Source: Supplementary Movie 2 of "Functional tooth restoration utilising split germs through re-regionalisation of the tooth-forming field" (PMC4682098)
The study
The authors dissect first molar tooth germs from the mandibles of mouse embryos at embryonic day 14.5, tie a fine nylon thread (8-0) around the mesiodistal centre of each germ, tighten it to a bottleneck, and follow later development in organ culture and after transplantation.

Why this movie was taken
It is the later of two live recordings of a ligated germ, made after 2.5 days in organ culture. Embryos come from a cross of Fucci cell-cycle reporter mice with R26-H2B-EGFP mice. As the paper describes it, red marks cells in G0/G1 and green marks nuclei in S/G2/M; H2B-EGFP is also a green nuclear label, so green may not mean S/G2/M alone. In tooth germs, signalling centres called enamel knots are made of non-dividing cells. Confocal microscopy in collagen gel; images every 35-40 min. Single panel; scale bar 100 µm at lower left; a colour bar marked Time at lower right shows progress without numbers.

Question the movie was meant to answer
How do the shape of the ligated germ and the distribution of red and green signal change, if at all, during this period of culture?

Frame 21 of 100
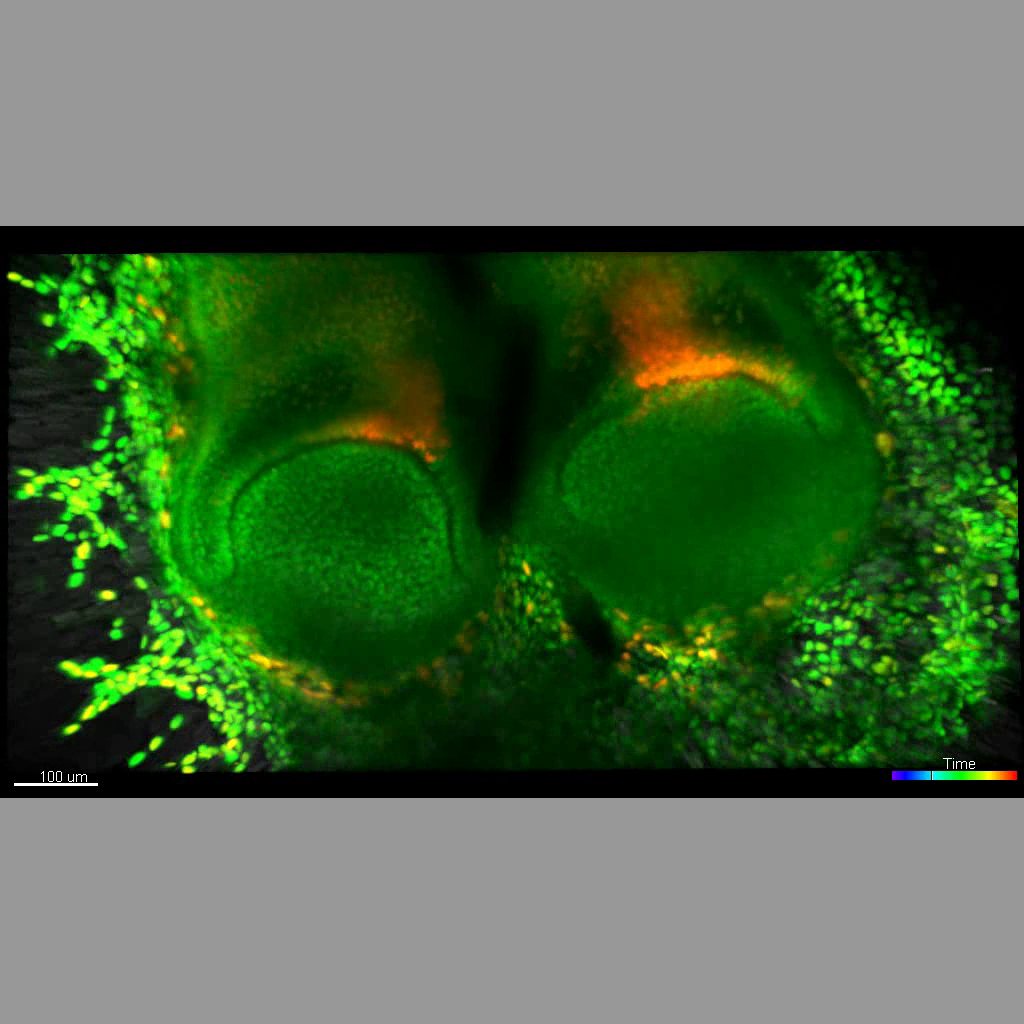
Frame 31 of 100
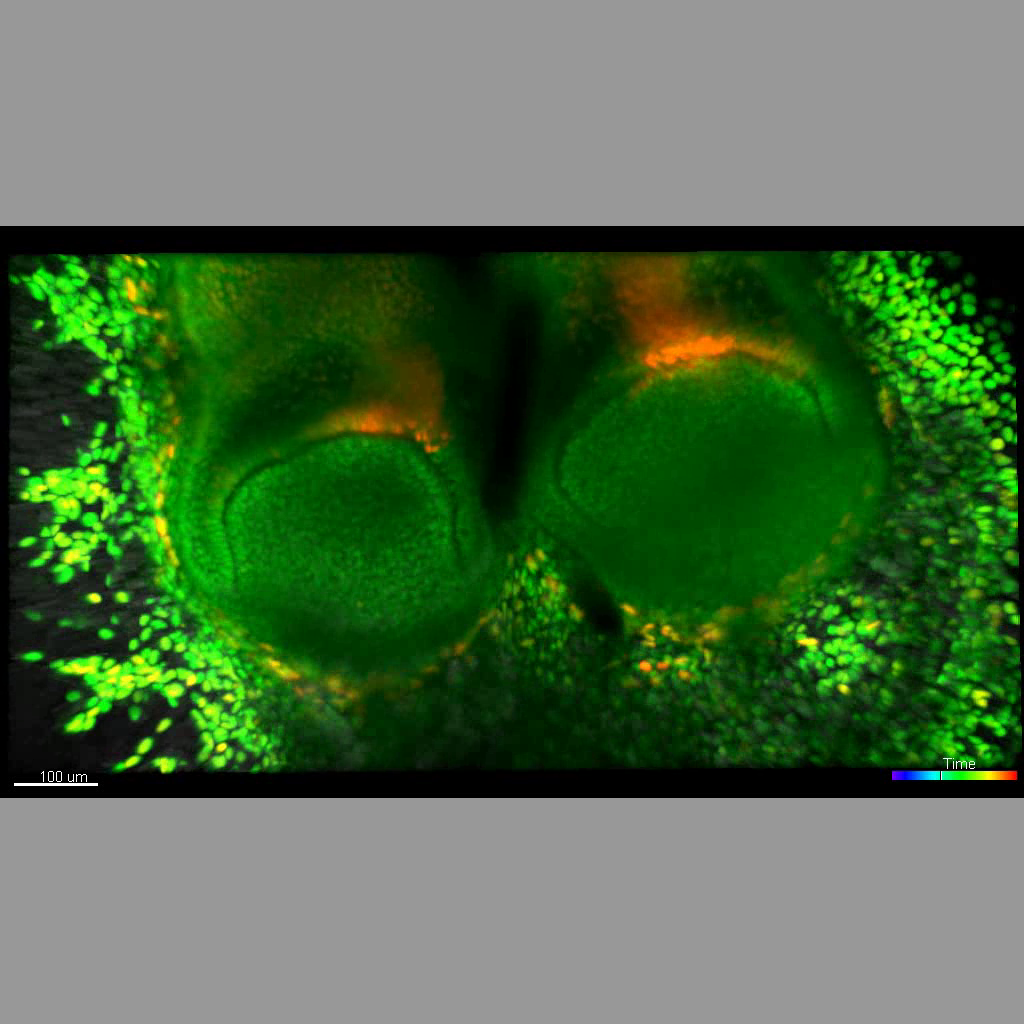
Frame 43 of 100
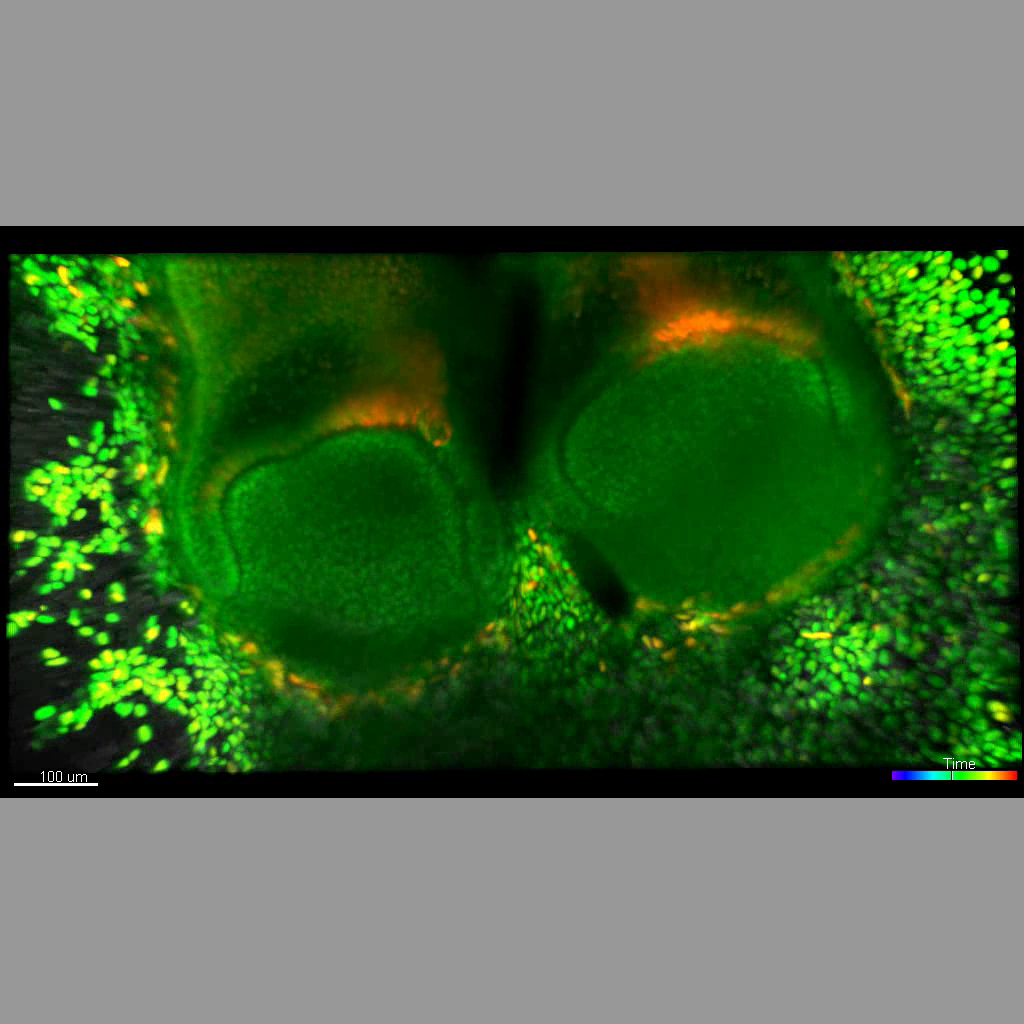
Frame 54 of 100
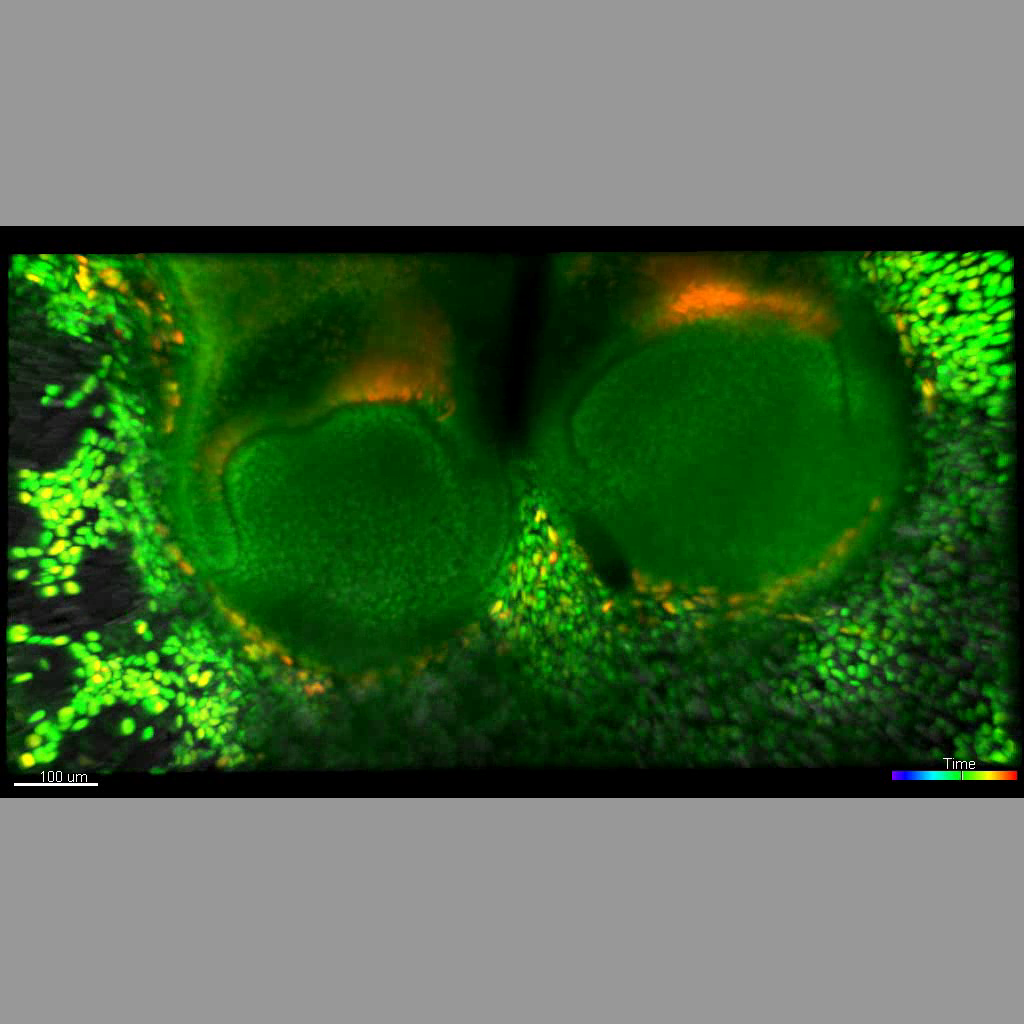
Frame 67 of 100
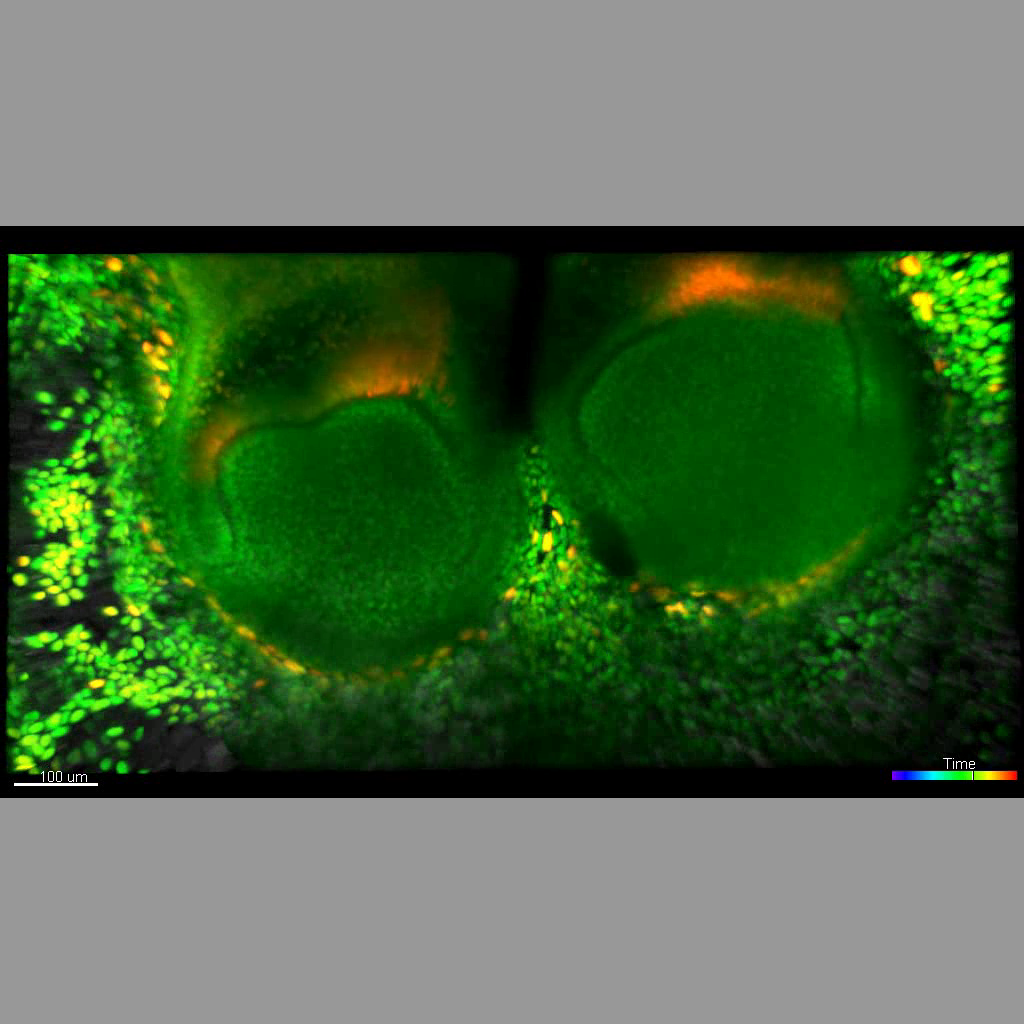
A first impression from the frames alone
A second G0/G1 site arises apart from the crest cluster, and a notch forms between them. Seen: a few faint G0/G1 nuclei on the outer shoulder (about frame 21) become a patch (31-43), then a strong second cap (67-100). The crest cluster keeps its place, and the weakly labelled epithelium between them sinks into a deepening notch. The patch starts as an isolated spot, not as a bud or split of the crest cluster. Known: secondary enamel knots mark new cusps in normal molars. Inference: half of a ligated germ can run the next round of cusp patterning in culture. Faint signal precedes the clear dip, so arrest may come before folding, although the outline was already flattening slightly at frame 31.

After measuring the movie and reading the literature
Second enamel knot forms in half a tooth
In one half of one tied-off mouse tooth germ, a second patch of non-dividing cells appears away from the first and a valley forms between them, as the paper already reports; the movie cannot tell whether the patch or the bending comes first.

A mouse molar gains cusps when secondary enamel knots, small clusters of non-dividing epithelial cells, appear away from the primary knot. The question is whether this happens in half of a tied germ, and in what order.

What could not be tested comes first: no knot marker on the filmed germ, no z-stack, and one assessable half of one germ. The other half's crest leaves the frame, and Movie 1 is an earlier stage with no second compact patch.

Within those limits the observation is confirmed. I traced the papilla-epithelium boundary through 72 distinct images. Shoulder red rises from 4-8 grey levels to about 98, starting as a small group of nuclei at frames 18-21. In 56 of 56 distinct images from frame 24, the gap between the shoulder patch and the crest has a point darker than half the patch. The notch between the sites deepens to 17.7 px, about 21 µm. Green falls while red rises, so gain or bleed-through is not the cause.

Some results weaken the first reader's wording. Isolated red nuclei lie along the ridge from frame 4, and a faint bridge appears at frames 37-60, so origin wholly apart from the crest is likely in this plane but not proved in depth. The crest cluster moves with growth and drift.

The order of arrest and bending is unresolved. Flattening of the future valley begins before the rise in maximum red in 14 of 36 analysis settings, together with it in 10 and after it in 12; against mean red it is earlier in 34. Moving the measuring point nearer the crest mostly puts flattening after red. True concavity starts at frames 22-29, with or after the first red nuclei. Neither 'arrest first' nor 'shape first' is shown, and no mechanism was tested.

The biology is the authors' own. Their text says secondary knots form at a distance from the primary knots and cites this movie. Fig. 2b marks this patch with an arrow, Fig. 2c marks two Fgf4 foci in each half of the split germ shown, and the supplement says the knot appears during the movie. Fig. 1 shows the resulting cusps. Knot identity in the filmed germ is thus inferred from matched germs, at about 0.92.

Beyond the source, the nearest opened paper shows molar valleys deepening in slices with proliferation blocked (PMC12079774). Only measured curves and an open timing question remain as new. Three-dimensional stacks of several ligated and unligated germs would settle it.

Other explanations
1. The patch existed from frame 1 at another depth and came into view. For: one optical view, possible slow focal drift, no z-stack. Against: it grows steadily from a few nuclei while the outline changes with it. Probability about 0.1.
2. The patch spread or split from the crest cluster. For: a tapered red tail at frames 1-4, scattered nuclei at 4-15, a faint bridge at 37-60. Against: dark gap in 56 of 56 images from frame 24. A link out of plane is untested. Probability about 0.1.
3. Cell-cycle exit by differentiation without knot identity. For: red marks G0/G1 only; no marker in the filmed germ. Against: a compact patch at a cusp tip, and Fgf4 foci in matched split germs. Probability about 0.05.
4. Display gain or green bleed-through. Against: green falls while red rises. Probability about 0.01.
Rivals 1 and 2 are compatible with knot identity; they concern when and where it began.

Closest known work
PMC4682098 (source; opened: text passages, Figs 1-3, supplement): nearest. Same germ, same patch, same interpretation. Left as new: only the measured curves and the finding that the order is unresolved.
PMC12079774 (opened, passages): in E15.5 molar slices the sulcus deepens even with proliferation blocked, though less than controls in the first 24 h. Same: valley formation in culture. Differs: unligated slices compared before and after culture, no live arrest signal.
PMC6344556 (opened, passages): IGF1 raises the number of Fgf4-positive knots in bioengineered germs; different manipulation.
PMC8126415 (not opened; abstract): cell-cycle exit in an earlier molar signalling centre.

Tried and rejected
'Flattening comes before arrest', which I leaned towards after a check, was rejected as a claim after a check: it depends on measuring point, chord and baseline length. With the measuring point 25-45 px nearer the crest, flattening is detected at frames 21-67. A fixed-length chord was dropped because a growing papilla alone lowers it. By the size-normalised measure the crest rises while the valley falls, so the measure is not driven by growth in one direction only. Red onset also depends on the window (18 to 34). The shoulder window of a check is switched at frame 44; the small dip at 46-49 was not interpreted. First scale-bar attempts failed. Searches returned no other ligated-germ Fucci movie.

